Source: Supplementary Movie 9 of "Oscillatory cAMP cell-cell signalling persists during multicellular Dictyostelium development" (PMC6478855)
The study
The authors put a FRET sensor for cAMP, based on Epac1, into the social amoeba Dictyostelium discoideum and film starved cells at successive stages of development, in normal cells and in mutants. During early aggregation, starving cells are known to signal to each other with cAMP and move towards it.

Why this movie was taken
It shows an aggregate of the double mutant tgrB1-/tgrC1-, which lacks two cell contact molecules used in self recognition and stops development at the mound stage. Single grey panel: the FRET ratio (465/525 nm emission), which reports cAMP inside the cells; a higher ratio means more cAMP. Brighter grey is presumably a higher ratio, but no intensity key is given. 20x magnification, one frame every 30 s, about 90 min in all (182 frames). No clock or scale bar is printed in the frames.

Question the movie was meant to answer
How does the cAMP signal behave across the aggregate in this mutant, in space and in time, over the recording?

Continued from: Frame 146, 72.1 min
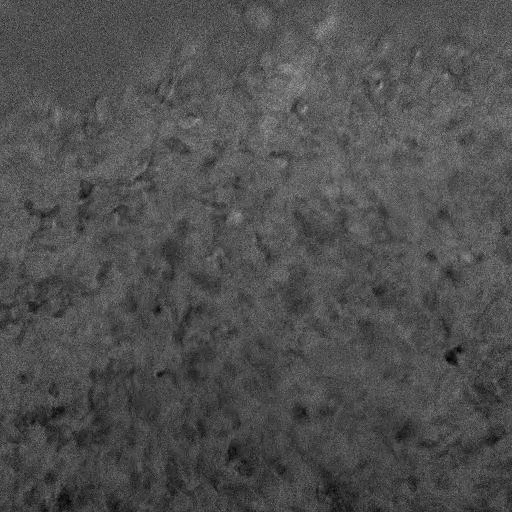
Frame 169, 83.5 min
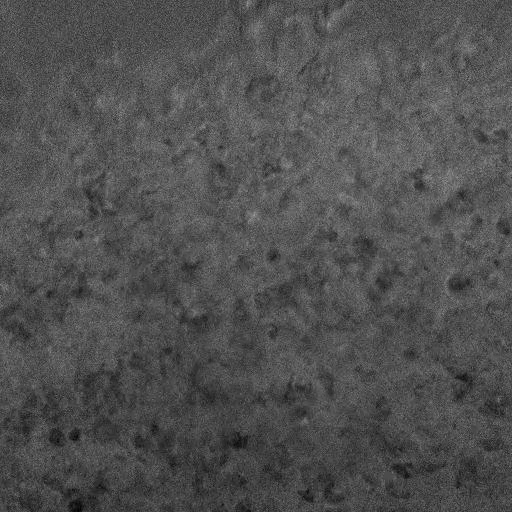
The mound still starts small cAMP responses but no longer builds them into a wave crossing this view. The raised upper patch seen at 72.1 min becomes a narrow, weakening band that travels inward and then sideways through the upper tissue until about 76 min, roughly ten cell lengths. A second group, near the upper lateral edge, appears by 75.6 min, is clearly high at 77.6 min, moves several cell lengths inward as it shrinks to a few cells by 79.6 min and is gone by 81.5 min. A third small group fires at the lower edge from about 76.6 to 78.1 min. All rise and fall like brief relay responses, so cells in separate places can still excite and recover, and each wavelet is passed only a short way at most. They do not share one source or rhythm. Probably too few neighbours respond strongly enough to carry the signal on; waves fading in from outside the view are also possible.

Apart from that edge group, the lower tissue stays at a low ratio. Many low cells now look compact, and one tapered low cell becomes rounder between 79.6 and 83.5 min, as expected if polarity relaxes without regular cAMP cues, though focus may contribute. The drift of cells toward the centre has also stopped by about 77 min.

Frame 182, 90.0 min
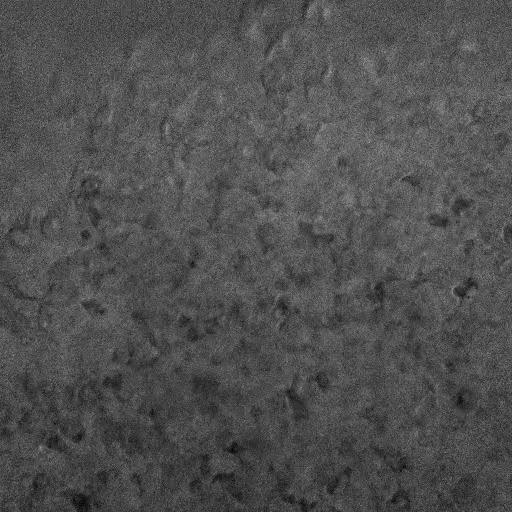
The mound ends the recording without coordinated cAMP signalling in this view. No front crosses the tissue in 6.5 min, longer than one earlier wave interval. The small responses of the previous 12 min gain no clear successor beyond faint flickers at the margins, near 84 and 88 min, so they were probably isolated attempts rather than a new rhythm. With few neighbours firing, secreted cAMP probably stays below the level needed to trigger ACA in resting cells.

The cells themselves are not inert. A very low, compact cell near the lateral edge becomes lobed by 88 to 90 min, another in the lower tissue lengthens into a wedge, while an elongated neighbour becomes more compact. Such uncoordinated reshaping, with no net convergence and little common alignment, suggests that motility continues without a shared cue.

Overall, this mutant mound shows strong rotating or periodic waves interrupted by silence. TgrB1–TgrC1 contact is thus not required for relay, but one mutant movie cannot show whether its loss causes the final collapse.

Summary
Aggregating Dictyostelium cells are known to relay cAMP: receptor binding activates adenylyl cyclase, secreted cAMP excites neighbours, then adaptation and phosphodiesterase reset each cell. Taking brighter as a higher ratio, this mutant aggregate showed relay-like waves that came and went. From 0 to about 11 min a spiral made two strong turns, of nearly 6 and then 5 min. On the third its inner end failed, while the outer arm ran on at near full strength and died by about 18 min. Activity returned at the edges by 25.4 min. Waves then entered from the upper lateral edge, first 6 min and then a steady 5 min apart, usually dying before the centre; the wave at 52.7 min had about a quarter of the usual strength. At 55.2 min almost all recognisable cells were replaced, so the view or focus probably changed. Two main arms then rotated around a low centre until about 60.7 min. The waves were gone by 62.7 min; only small local responses followed, at several places between 64 and 80 min. While spiral arms turned, cells drew together by about 1 to 1.5% in area per minute; this stopped when the waves did.

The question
Partly. In space, cAMP rises as travelling, curved and rotating fronts; the frames from 0 to 13.9 min and 55.2 to 60.7 min show this best. In time, activity is roughly periodic at about 5 min, pauses between 18 and 23 min, resumes, repeats locally within about 2 min in the second view, and ends in low, uncoordinated signal from 62.7 to 90 min. Aggregates lacking TgrB1 and TgrC1 can therefore still propagate cAMP waves and change their rate. Only part of the aggregate is visible; another movie of this mutant keeps oscillating about every 5 min beyond 120 min, so the silence here is not general. The jump at 55.2 min prevents following the same cells throughout, and a step from 5 to 2 min cannot be separated from the change of view. Focus drift could exaggerate the late change in cell shape. The loss cannot be attributed to the mutations from this movie alone.

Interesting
1. Arms in the second view revisited some tissue after 1.5 to 2 min, against 5 min before, just before waves vanished. Wild-type loose mounds also oscillate about every 2.5 min (PMC6345914), so speed need not cause collapse, though incomplete recovery might. The first spiral's inner end also failed as its interval shortened to 4.5 min. The sequence is clear, the cause a guess. Timed cAMP pulses to perfused mutant and wild-type cells would show whether responses shrink at short intervals.

2. Cells pointed inward and converged while waves ran at 55 to 61 min, turning slightly against the arms; by 70 to 72 min alignment and convergence had roughly halved, and by 77 min convergence had stopped. Between 26 and 54 min cells instead spread toward the edges. Repeated cAMP cues may steer cells without TgrB1–TgrC1 contact. I am fairly sure of the movement and less sure of its cause. Tracking cells in three dimensions while waves are blocked, then restored by pulses, would test this.

3. Neighbouring cells differed: some very low cells fired late, while a few never visibly responded. Cells may differ in excitability, though sensor level, cell death or focus could explain this. I am confident of the variation, not its cause. A viability dye, a sensor-level measurement and uniform cAMP stimulation would separate these.

